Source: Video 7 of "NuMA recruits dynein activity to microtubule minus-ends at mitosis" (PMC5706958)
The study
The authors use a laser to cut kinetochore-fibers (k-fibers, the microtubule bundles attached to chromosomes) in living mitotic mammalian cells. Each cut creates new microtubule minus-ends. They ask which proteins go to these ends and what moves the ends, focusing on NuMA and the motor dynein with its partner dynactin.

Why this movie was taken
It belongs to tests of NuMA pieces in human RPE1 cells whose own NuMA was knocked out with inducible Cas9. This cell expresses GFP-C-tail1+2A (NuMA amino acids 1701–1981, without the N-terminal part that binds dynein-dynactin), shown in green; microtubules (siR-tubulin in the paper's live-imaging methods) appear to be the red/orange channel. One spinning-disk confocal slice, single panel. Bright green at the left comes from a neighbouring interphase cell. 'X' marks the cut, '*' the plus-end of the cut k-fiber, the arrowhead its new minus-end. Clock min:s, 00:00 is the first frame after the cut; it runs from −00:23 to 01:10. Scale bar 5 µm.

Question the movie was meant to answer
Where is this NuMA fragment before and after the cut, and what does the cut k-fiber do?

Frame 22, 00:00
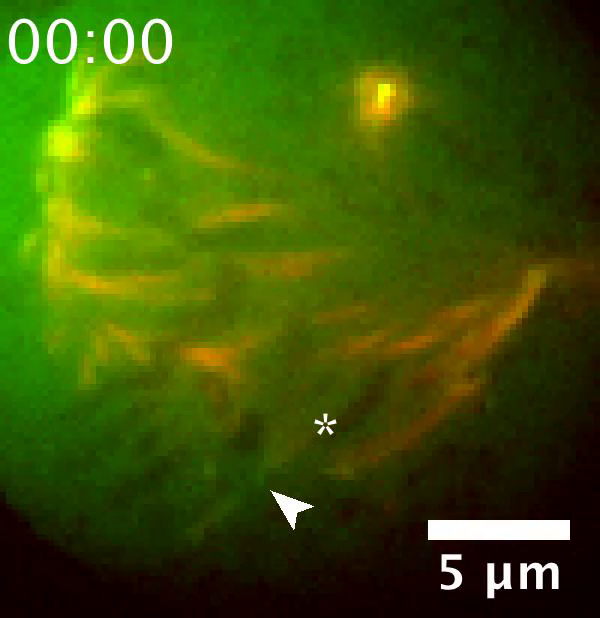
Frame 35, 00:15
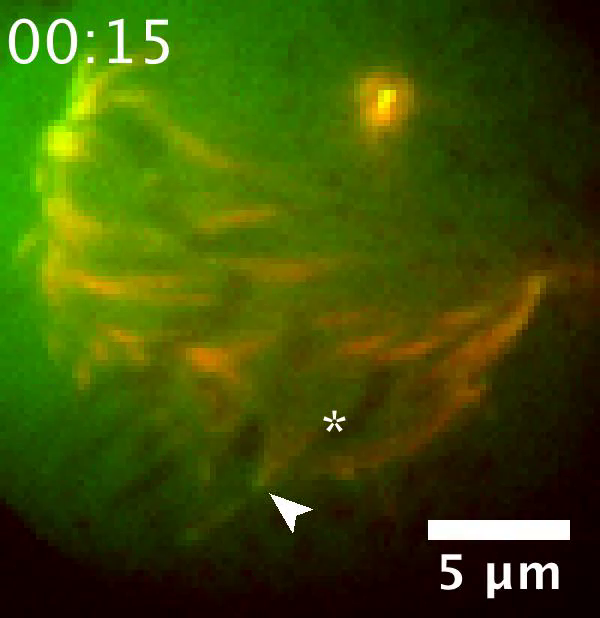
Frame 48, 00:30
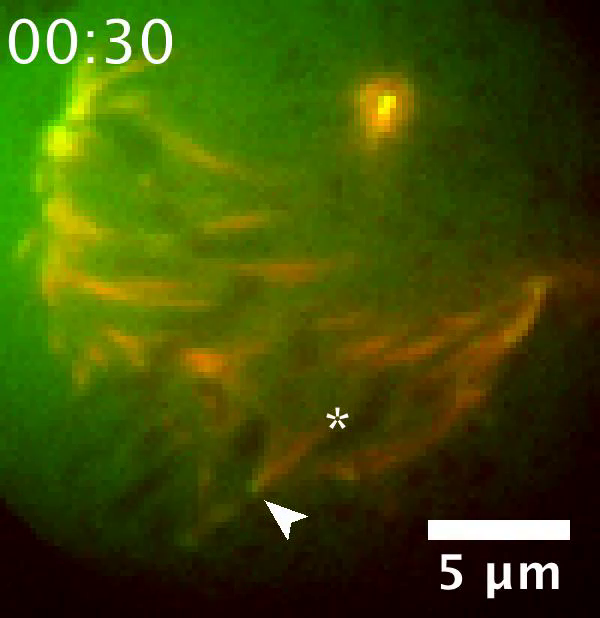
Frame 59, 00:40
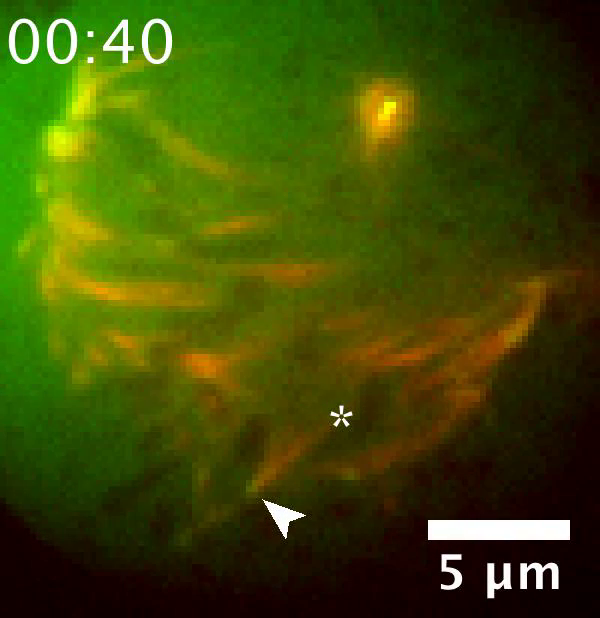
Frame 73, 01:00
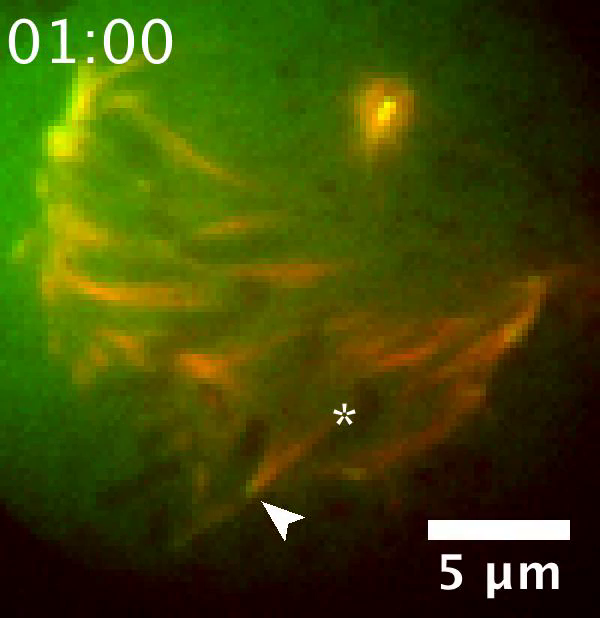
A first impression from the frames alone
The streak beyond the cut persists and strengthens when a severed outer piece should have disassembled. Seen: a thin tubulin streak lies beyond the cut at 00:00. It strengthens through 01:10, keeps some NuMA tail fragment at its outer end, and meets the stub tip at a slight angle. Known: in mammalian cells the outer piece with exposed plus-ends usually shrinks away within seconds. Inference: the streak could be uncut microtubules, an out-of-plane neighbour, or an outer piece that survived or regrew toward the stub. Survival could be helped by the tail fragment at its minus-ends or by siR-tubulin, whose taxane-type ligand stabilises microtubules. If it is a physical bridge, it could also restrain the stub and weaken the reading that missing dynein-dynactin alone explains the immobility.

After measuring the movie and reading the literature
Streak beyond cut: probably bleaching, then dye recovery
In this one movie a faint microtubule streak stays beyond the laser cut and brightens over 70 seconds, but the cut fiber's stub and two nearby uncut structures also dim and then at least partly recover, so the brightening is probably dye recovering from bleaching rather than new microtubules.

The decisive tests, a z-stack, stably tagged tubulin, a plus-end marker and a bleach-only control, do not exist for this cell. What follows rests on one cut.

When a k-fiber is cut, the chromosome-side stub persists and the pole-side piece is expected to disassemble; a study with GFP-tubulin, which included unfocused spindles, says so explicitly (PMC10348741). In Video 7 a faint streak is nevertheless present beyond the cut in 12 of 12 post-cut images, and its red contrast rises from 13 to 33 grey levels by 70 s. The observation is confirmed.

The rise does not show new polymer. Red falls around the cut in a broadly graded way, to 0.60 at 1-2 um and 0.94 at 9 um, while green beyond 0.9 um hardly changes. Both uncut structures measured close by also dim and then regain 66% and 89% of their earlier contrast; the streak regains 67% and the stub 87%. The 551 nm pulses therefore probably bleached the red dye, which then recovered. That recovery is dye exchange is inference; I found no source for its speed. The NuMA fragment marks the streak at once and stays flat, which argues for microtubules already there at 00:00.

Several measurements go against this account. The outermost streak point ends at twice its pre-cut red contrast. One uncut fiber recovers only slightly, and its middle neither dims nor recovers in contrast. Two distant objects brighten above pre-cut levels, so focus or labelling also changes. A late registration jump is unresolved.

Persistence is most simply explained by residual or overlapping microtubules; the streak shifts 0.2-0.3 um sideways. Some outer-side material remains in 3 of 5 other movies, including 2 of 2 knockout movies without the fragment, but clear brightening occurs in only 1 of 5 (Video 6); Video 5 shows no net recovery and Video 4 fades. Those windows include neighbours, so they show only that the fragment is probably not needed. Stabilisation by siR-tubulin cannot be tested.

The paper reports recruitment, slow stub growth and no transport (Figure 6D), not the streak. Whether the streak restrains the stub cannot be told, so this movie gives no evidence for or against a tether. What is left as new is one surviving streak of uncertain identity, of low interest until a tagged-tubulin z-stack is done.

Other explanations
1) Truly severed outer piece that survived (about 20%). For: old path, outer green spot retained. Against: with GFP-tubulin the pole-side segment is reported to depolymerise quickly (PMC10348741). Protection by the fragment seems unnecessary, since outer-side fibers remain in 2 of 2 knockout movies without it, but their identity is uncertain. Protection by siR-tubulin untestable here: every siR movie shares it; authors report no detected dynamics defect.
2) Regrowth toward the stub (about 10%). For: red gap closes; outermost red doubles. Against: green signal was already measurable near the gap at 0 s (15 at 3.2 um, 12 at 70 s) and did not grow; part of the closure is the stub tip. The green estimator takes a maximum and is biased upward, so this is weak.
3) A fiber newly in plane (about 8%). For: sideways shift, unresolved late registration jump, distant brightening. Against: streak already visible in the first post-cut image in both channels.
4) No cut at all, only bleaching (about 2%). Against: a new green end spot forms at the stub tip and holds.
Mechanical bridge: cannot tell. No recoil or second-cut test; closeness in one slice is not attachment.

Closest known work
PMC10348741 (opened) is nearest: cut k-fibers in control and p50-unfocused PtK2 spindles, stub persists and regrows, pole-side segment depolymerises quickly. Same: geometry, an unfocused spindle, stub regrowth. Differs: PtK2 and GFP-tubulin; no residual streak described in the passages read. Left as new: only one streak of uncertain identity under siR-tubulin.
PMC11812572 (opened): purified NuMA binds and stabilises minus-ends, including laser-made ones, never new plus-ends; does not predict survival of an exposed plus-end.
PMC6635507 and PMC11623564 (abstracts only): NuMA at k-fiber minus-ends with IFT88; NuMA C-terminus suppressing minus-end dynamics. Neither abstract addresses the outer piece.

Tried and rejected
Repeated frames removed. Pixels under X, arrowhead and asterisk masked; readings beside marks in a check and the 0-0.9 um ring in a check discarded, since the overlay makes them meaningless. Pre-cut values now taken from frame 1, which has no X. My first draft said outer fibers brighten later in both Videos 5 and 6; a check supports this only for Video 6, so it is withdrawn for Video 5. Fragment-dependent survival rejected as necessary, tentatively. Fold-recovery comparison (streak 2.5x, stub 2.2x, rod 1.6x) depends on depth of bleaching, so recovery relative to before is used instead.

